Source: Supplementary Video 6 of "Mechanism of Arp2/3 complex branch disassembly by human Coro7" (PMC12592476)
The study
The authors use purified proteins, cryo-EM, TIRF microscopy in a microfluidic flow cell, and cell experiments to ask how human Coro7, a coronin-family protein, acts on branched actin networks. The Arp2/3 complex starts a branch (daughter) filament on the side of an existing (mother) filament. Coro7 has two β-propeller domains and a C-terminal Central-Acidic (CA) region; full-length protein and fragments were tested separately.

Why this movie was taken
It is the test of the isolated CA fragment. There are no cells: fluorescently labelled rabbit muscle actin filaments, tethered to a coverslip through biotinylated seeds, carry branches made with Arp2/3 complex and N-WASP WCA. Branches are aligned with the buffer flow. The frames show magenta and cyan; the text names Alexa 488 and Alexa 647 actin but does not say which colour is which. Single panel, one image every 25 s, clock from 0 to 1425 s, scale bar 2 µm. At 125 s the flow rises from 25 to 200 µL/min, raising the estimated force on a roughly 2 µm branch from about 0.05 to 0.45 pN.

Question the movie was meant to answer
What happens to the filaments and branches over time under flow in the presence of this fragment?

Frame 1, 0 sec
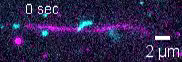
This is a branched actin network reduced to its essentials: a mother filament held to the glass through biotinylated seeds, with daughter filaments that Arp2/3 complex nucleated on its side after activation by N-WASP WCA. From other work, Arp2/3 stays in the junction, capping the daughter's pointed end and gripping the mother, while the daughter's barbed end remains free. A branch is lost when that junction fails, and ageing of the complex, pulling force and debranching proteins can all hasten this. The experiment asks whether Coro7's CA region, without its β-propellers, weakens the junction, protects it or does neither. CA regions in related proteins bind Arp2/3, so a direct effect is plausible.

At the start, the junction is intact under only about 0.05 pN. The mother runs roughly 16 µm and is gently bowed, so the weak flow leaves it somewhat slack between attachments. Near its middle, a differently labelled daughter about 2 µm long leaves its side and bends over along the mother's axis, as expected for a branch trailing in the flow. A fainter, blurred patch farther along may be a second branch swinging in and out of the TIRF field. The compact spots nearby could be short branches or actin stuck to the glass.

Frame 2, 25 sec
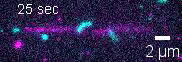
Both Arp2/3 junctions hold at about 0.05 pN. The faint patch farther along the mother now resolves into a daughter filament of nearly 2 µm, leaving the opposite side at roughly 55-60° and tilted the same way as the first. That supports the earlier guess of a second branch. Arp2/3 branches are typically set near 70°, so at this low drag the junction and the daughter's own stiffness probably resist most of the bending. The daughter's sharper outline more likely means that it has settled closer to the glass than that it has grown.

The first daughter keeps its length and its curved, flow-trailing shape. The mother has straightened, as a filament fluctuating between sparse tethers would, and shows no break. The compact spots keep their spacing as the field drifts, so they are probably actin stuck to the glass rather than short branches. No debranching is visible yet, but 25 s under weak force says little about what CA does.

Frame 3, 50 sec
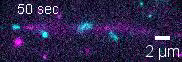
Both daughters stay on the mother, so their Arp2/3 junctions still hold at about 0.05 pN; what changes is how firmly the filaments lie in the TIRF field. The mother turns fainter, more diffuse and gently bowed again, and the first daughter blurs from a crisp curve into a broad smear of about the same length. Both are what thermal motion of a loosely tethered network would give during an exposure, although a slight loss of focus could add to it. The second daughter keeps its angle and direction; its base has dimmed, probably because that part has lifted from the glass, since its outer part has not been carried away.

One earlier reading needs softening: a faint streak in the daughters' label now joins the spot just beside the mother to its side, so this may be a short third branch with its outer part near the glass. The mother shows no clear severing, and no effect of CA can be read yet.

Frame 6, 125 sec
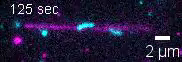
The stronger flow has reached the network, and both daughters respond by bending, not detaching. Through 100 s they only fluctuate as before; then, within one 25 s interval, the second daughter swings from roughly 45-50° to about 15-20° from the mother, and the first flattens almost parallel to it. Both tips point downstream. The ninefold rise in drag (to about 0.45 pN on a 2 µm branch) now probably outweighs the stiffness of filament and junction. The filaments also stand out more, partly because the background drops by about a third in the same frame while the stuck actin keeps its brightness; the new flow may have washed free labelled actin away. The daughters' bases stay at the same sites on the mother, so both Arp2/3 junctions survive the first moments of the higher load.

The compact spot beside the mother does not swing with them, which weakens the 50 s suggestion of a third branch, although a branch with its tip stuck to the glass would also stay put. The real test of junction lifetime starts here; nothing yet separates a protective CA from an inert one.

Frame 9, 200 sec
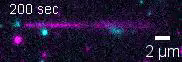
The first Arp2/3 branch has been lost: its daughter is present at 125 s, gone by 150 s and does not return. The whole ~2 µm filament vanishes within one 25 s interval, with no shortened intermediate, so the junction probably failed and flow carried the daughter away. A break very near its base would look the same. Bleaching is unlikely, since the compact spot in the same label stays bright. Whether Arp2/3 left too is unknown, as it is unlabelled; in other work with mammalian Arp2/3 it usually stays on the mother at first (PMC10816697).

The second daughter stays at its site, so equal nominal load has not broken both junctions. It and the downstream mother are blurred again, as expected if thermal motion continues under the stronger flow. The mother is only about half as bright just downstream of the lost branch as on either side, but it was so before the branch left, so this is not damage from debranching; the signal there stays well above background, with no sign of severing.

Force alone could explain one loss soon after the flow step, so CA's effect remains unresolved.

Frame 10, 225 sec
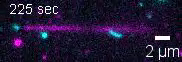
The remaining Arp2/3 junction is still holding, now 100 s after the load rose to about 0.45 pN. The second daughter, a haze at 200 s, is again a crisp filament of just under 2 µm, rooted at the same site on the mother and trailing downstream at roughly 20°, much as at 125 s. Its unchanged length gives no sign of severing or shortening, so the earlier blur was probably the filament moving within the thin TIRF field.

The mother does the reverse upstream, where its sharp stretch turns broader and dimmer while the nearby actin spots stay compact; that favours local fluctuation over defocus. The stretch downstream of the lost branch keeps about half its neighbours' brightness, unchanged since 200 s, and the far segment stays in line, so the mother is probably one continuous filament with less visible label there.

With one branch lost and one surviving, CA's effect still cannot be separated from chance differences in junction lifetime.

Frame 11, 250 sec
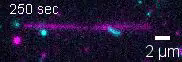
The surviving Arp2/3 junction holds for another 25 s at about 0.45 pN, now 125 s into the higher load. The second daughter is still rooted at the same site on the mother, but it now curves, leaving the side fairly steeply and then bending over toward the flow direction. That is the shape expected if the junction keeps the base at an angle while drag bends the free part. It looks slightly shorter than at 225 s, but by no more than its frame-to-frame fluctuation, so this is more likely the tip lifting from the glass than subunit loss or severing.

The mother keeps both ends and its alignment. Its upstream end is narrower again, and faint signal still crosses the dim stretch below the lost branch's site, which fits a continuous filament fluctuating between tethers. No new debranching occurs, and one persistent branch cannot show whether CA stabilises the junction or does nothing.

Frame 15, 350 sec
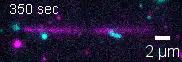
The surviving Arp2/3 junction has now held for 225 s at about 0.45 pN, whereas the first failed within about 25 s of the flow step. Its daughter swings as if hinged at the base: by 275 s it lies almost along the mother, at 300 s it fades to a haze, and by 350 s it is crisp again at about 25°, on the same side and at the same site. It probably lifted partly out of the TIRF field and settled back, because a detached filament would have been carried off. Its length is again just under 2 µm, which supports tip movement rather than subunit loss as the reason it looked shorter at 250 s.

The mother's dim stretch carries about 40% of its neighbours' signal at 350 s, against about 50% at 250 s and 300 s, but never falls to background, and the far part keeps its alignment. A break is therefore not indicated. Because the dimness keeps the same place, lower label density there is at least as likely as a section held away from the glass. One long-lived branch is compatible with CA being protective or inert, and argues only against rapid, uniform debranching.

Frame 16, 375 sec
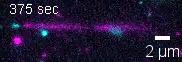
The surviving Arp2/3 junction is still holding after 250 s at about 0.45 pN, and nothing in the network has clearly changed state. Its daughter, crisp at 350 s, has spread into a dim haze, but the haze sits at the same site and on the same side of the mother. A debranched filament would be swept away, so the daughter is more likely swinging within or partly above the TIRF field during the exposure, as it did at 300 s. The neighbouring actin spots stay compact, which argues against defocus.

The mother's dim stretch is as bright as at 350 s, about 40% of the segments on either side, and still lies in line with both. Steady signal through it makes severing unlikely and suggests a lasting property of this part of the filament, such as sparser label or greater height above the glass. This adds to one branch's lifetime, but still does not show whether CA protects the junction or leaves it alone.

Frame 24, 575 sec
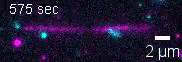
The surviving Arp2/3 junction has now lasted 450 s at about 0.45 pN, and no debranching occurs in this interval. The haze at 375 s was indeed the daughter still attached: it lies closer to the mother at 400 s, then from 450 s is repeatedly seen as a distinct filament rooted at the same site, trailing downstream at roughly 20-30°. Its length stays just under 2 µm within the blur, so neither growth nor progressive subunit loss is apparent, and the drag on the junction should be about the same throughout.

The mother keeps its length. Its dim stretch stays in the same place at about half its neighbours' brightness, never reaching background, so no severing is evident.

From other work, mammalian junctions lose phosphate within seconds, yet even the weaker ADP junctions last over an hour unloaded and about two minutes at 3.7 pN (PMC13348673). Several minutes at 0.45 pN therefore needs no protective factor, and one long-lived branch beside one lost early cannot distinguish protection by CA from no effect.

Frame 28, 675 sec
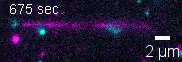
The surviving Arp2/3 junction is still holding after 550 s at about 0.45 pN, and neither debranching nor severing occurs in this interval. The daughter is well defined at 600 s, then hazier, and dimmer by 675 s, but it stays rooted at the same site, on the same side of the mother, and trails downstream at a similar angle. Its visible length remains near 2 µm within the blur, so it is probably swinging or lifting in the TIRF field. Some bleaching could contribute, but no progressive shortening is evident.

The mother's dim stretch looks like a gap at 650 s and nearly bridged at 675 s, but its own signal is the same; the segment downstream has dimmed, which lowers the contrast. The mother is therefore still best read as one intact filament with a constantly weaker stretch, while other parts move toward and away from the glass.

If CA is bound here, it has not made this junction fail quickly, but whether it lengthens junction lifetime needs many branches and a control without CA.

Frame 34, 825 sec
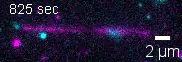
The surviving Arp2/3 junction is still holding 700 s after the flow rose to about 0.45 pN, with no debranching in this interval. Its daughter, dim at 675 s, is crisp and bright again at 700 s, stays distinct through 800 s, and blurs once more by 825 s, always rooted at the same site and trailing downstream. That quick recovery makes bleaching an unlikely cause of the earlier dimming and favours movement in and out of the TIRF field. At its sharpest the daughter is still nearly 2 µm long, so neither its length nor the pull on the junction has clearly changed.

The mother's middle stretch falls at 825 s to about 40% of its neighbours' brightness, from about half, and still carries clear signal. At the same time the far part swings sideways by about half a micrometre while the upstream end stays put, as it also did briefly at 725 s. The two parts move as one line, which fits an unbroken filament anchored upstream and trailing in the flow.

The longer survival again argues against rapid, uniform debranching, but does not separate protection by CA from no effect.

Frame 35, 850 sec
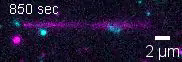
The surviving Arp2/3 junction is still holding, now 725 s after the load rose to about 0.45 pN. Its daughter is still dim at 850 s, though slightly narrower in outline than at 825 s, on the same side of the mother and trailing downstream from the same site. It still shows nearly 2 µm of length, so there is no clear shortening.

The mother's far end has swung back sideways by roughly half a micrometre relative to the stuck actin spots, bringing the two brighter parts into a straight line. That far end is therefore probably free or loosely held, with the filament anchored upstream. If it is free, a severed far part should have been swept away, so its persistence favours one continuous filament. The dim middle is slightly brighter than at 825 s, at about half its neighbours' signal as usual.

CA's effect on junction lifetime remains unresolved.

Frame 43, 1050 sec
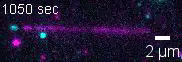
The second Arp2/3 branch has now been lost. Its daughter is sharply defined at 950 s, still nearly 2 µm long, rooted at the usual site and trailing downstream, but it is absent at 975 s and has not returned by 1050 s. As with the first branch, the whole filament disappears within 25 s without shortening beforehand, so the junction probably failed and flow swept the daughter away; a break very near its base would look the same. The nearby spot in the same label stays bright, ruling out general bleaching, and earlier hazes never lasted this long.

The mother remains continuous across the vacated site, so debranching did not sever it there. Its far part, however, moves by 975 s roughly 0.4 µm toward the side the daughter had occupied and stays displaced through 1050 s. A daughter held obliquely in flow should pull its mother slightly toward the opposite side, so the shift is probably the mother relaxing as that load is removed, although similar brief swings occurred earlier.

The two junctions survived up to 25 s and about 825-850 s at the higher flow. Such a spread fits random failure under load. CA, if bound, does not make branches permanent, but two lifetimes without a control cannot show whether it slows or hastens their loss.

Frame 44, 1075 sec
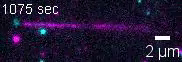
No branch remains to test, and the system did not clearly change state. No filament in the daughters' label has reappeared at either vacated site by 1075 s, now at least 100 s after the second daughter was last absent on first view. This strengthens the reading of true debranching over a daughter lifted out of the TIRF field.

The mother filament persists under the stronger flow. Its upstream half is sharper than at 1050 s and its far end fainter, while the middle stretch stays at about half its neighbours' brightness; that probably reflects upstream and far sections moving toward and away from the glass, with no sign of severing or shortening. The far part keeps the sideways position it took when the daughter left. The actin spot just beyond the upstream end has dimmed and shifted by about 0.3 µm relative to the other stuck spots, so it is probably held loosely, but whether it is connected to the mother is unclear.

CA, if bound, is not visibly breaking up the mother; its effect on junction lifetime remains open.

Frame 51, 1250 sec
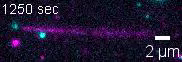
The bare mother filament carries on unchanged through another 175 s at the higher flow: no daughter reappears at either vacated site, and the mother keeps its roughly 16 µm length.

What it shows best is how it is held. Its upstream end stays put relative to the stuck actin spots, while its far part swings sideways by about 0.5 µm, tilting away at 1100 s, lining up again at 1125 s and lying displaced once more by 1250 s. That fits a filament anchored upstream, probably near its biotinylated seed, and trailing with a loosely held or free far end. The weak middle stretch is at its least distinct at 1150 s and 1225 s, about two thirds as bright as its neighbours, and always carries signal, so severing remains unlikely; the broader, fainter outline at 1250 s probably reflects movement, as crisp stretches returned after earlier blurring.

The spot just upstream of the mother brightens by 1125 s and dims again while wobbling, so its earlier dimming was not simply bleaching.

With CA, the mother neither breaks nor visibly shortens, but junction lifetime can no longer be tested here.

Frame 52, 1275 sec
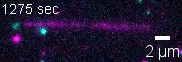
The bare mother filament did not change state over this interval. No daughter reappears at either vacated Arp2/3 site, now 300 s after the second branch was first missing, so true debranching remains the best reading.

The mother keeps its length. Its far part swings back by roughly 0.3 µm into closer line with the upstream part, while its upstream end barely moves relative to the stuck actin spots, again as expected of a filament anchored upstream and trailing in the flow. The stretch beyond the middle is brighter, probably because it has settled closer to the glass, and this makes the middle look emptier although its own signal has not changed. Severing is not indicated.

The actin spot just upstream shifts sideways by about 0.5 µm relative to the other spots, but the mother's end does not follow it. That argues against a rigid link between them and supports a separate, loosely tethered piece of actin. None of this bears further on CA's effect at the junction.

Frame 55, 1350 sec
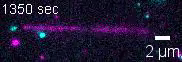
The bare mother filament did not change state over these 75 s. No daughter reappears at either vacated Arp2/3 site, now 375 s after the second branch was first missing, and the mother keeps its length and alignment under the higher flow, with no sign of severing or end loss.

Its middle stretch stays at about half its neighbours' brightness in all three frames, and its edges look crisper at 1350 s as the upstream part sharpens. That constancy fits a lasting property of the stretch, such as sparser label, better than a section moving repeatedly off the glass. The far part moves sideways by only about 0.1-0.2 µm, so it is lying steadily for now.

The loose actin piece just upstream becomes brighter and more compact by 1350 s, having probably settled closer to the glass, which again argues against bleaching as the cause of its dimming. The mother has now withstood 1225 s of the stronger flow with CA, but no junction remains on which to read CA's effect.

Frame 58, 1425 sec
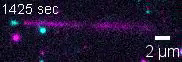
The bare mother filament did not change state before the movie ends. No daughter reappears at either vacated Arp2/3 site, now 450 s after the second branch was first missing, and the mother keeps its roughly 16 µm length after 1300 s of stronger flow. Its far part stays steady relative to the stuck actin spots. The middle stretch ends as it began, a little under half as bright as its neighbours and never at background, so one filament with a weakly visible section still fits better than severing. The loose actin piece upstream dims at 1400 s and recovers by 1425 s, as expected if it moves within the TIRF field.

Over the whole movie, both daughters left whole while the mother stayed, so failure was probably at or very near each junction, at very different times. With CA present there is no visible severing of the mother and no rapid loss of all branches. Whether CA slows, hastens or does not affect debranching needs many branches and a control without it.

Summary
Arp2/3 complex holds each daughter filament to the side of a mother, and flow pulls on that junction until it fails. At 0 s a roughly 16 µm mother carried one clear daughter and a blurred one, which by 25 s had resolved into a second branch; each was about 2 µm long. Both stayed attached under about 0.05 pN. When the force rose to about 0.45 pN at 125 s, both bent downstream without detaching at once. The first was gone by 150 s. The second swung about a fixed base, fading and sharpening, probably as it moved in the TIRF field, and was last seen at 950 s and missing by 975 s. Each daughter left whole, so failure was probably at or very near its junction. The mother, anchored upstream and trailing, swung at its far part but kept its length to 1425 s. One middle stretch was about half as bright as its neighbours throughout, without reaching background. No daughter reappeared at either site.

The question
In the flow with CA fragment, the two branches detached at very different times while the mother persisted without evident severing or shortening. The movie answers this clearly for these filaments, but only partly for what CA does. The 125 and 150 s frames show the first loss, 950 and 975 s the second; above, the daughter present at 225 and 575 s is absent at 1075 and 1425 s. The junctions lasted at most 25 s and about 825-850 s at the higher force. The study's movie without Coro7 has captioned losses about 66, 593 and 998 s after its flow step, and some branches survive to its end; with full-length Coro7 every branch in view is gone within about 63 s. The CA pair therefore resembles the control's wide spread more than the rapid clearance by full-length protein. Two branches still cannot exclude weak protection or weak debranching.

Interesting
The second daughter stayed near 2 µm for about 950 s, and the mother near 16 µm for the whole movie. In other work ADP-actin without monomers loses about 6 subunits per second from a free barbed end, though slower rates are also reported (PMC3181223); 2 µm would then go in about two minutes. Background fell by about a third at the flow step, which may mean free labelled actin was washed away. Monomers may remain near the critical concentration, or the ends may be protected. I am fairly confident of the constancy, not the cause; varying monomer concentration, with and without CA, would test it.

No daughter regrew, for about 1275 s at the first site and 450 s at the second. In other work Arp2/3 usually stays on the mother after debranching and can renucleate, but without monomers it leaves within about 2 s (PMC10816697). Absent regrowth could thus mean few monomers, or that Arp2/3 left; confidence is low. Labelled Arp2/3, with monomers supplied, would distinguish these.

When the second daughter left, the mother's far part settled about 0.25 µm, on average, toward the side it had occupied. An oblique daughter in flow should pull the mother the other way, so this may be released load. The shift is measured on one filament; repeating it across branches on both sides would test it.

The mother's dim stretch lay just downstream of the first branch site from the first frame. Its constancy favours sparse labelling, as at a seed or an annealed join, over lifting, without proving it; labelling seeds separately would help.

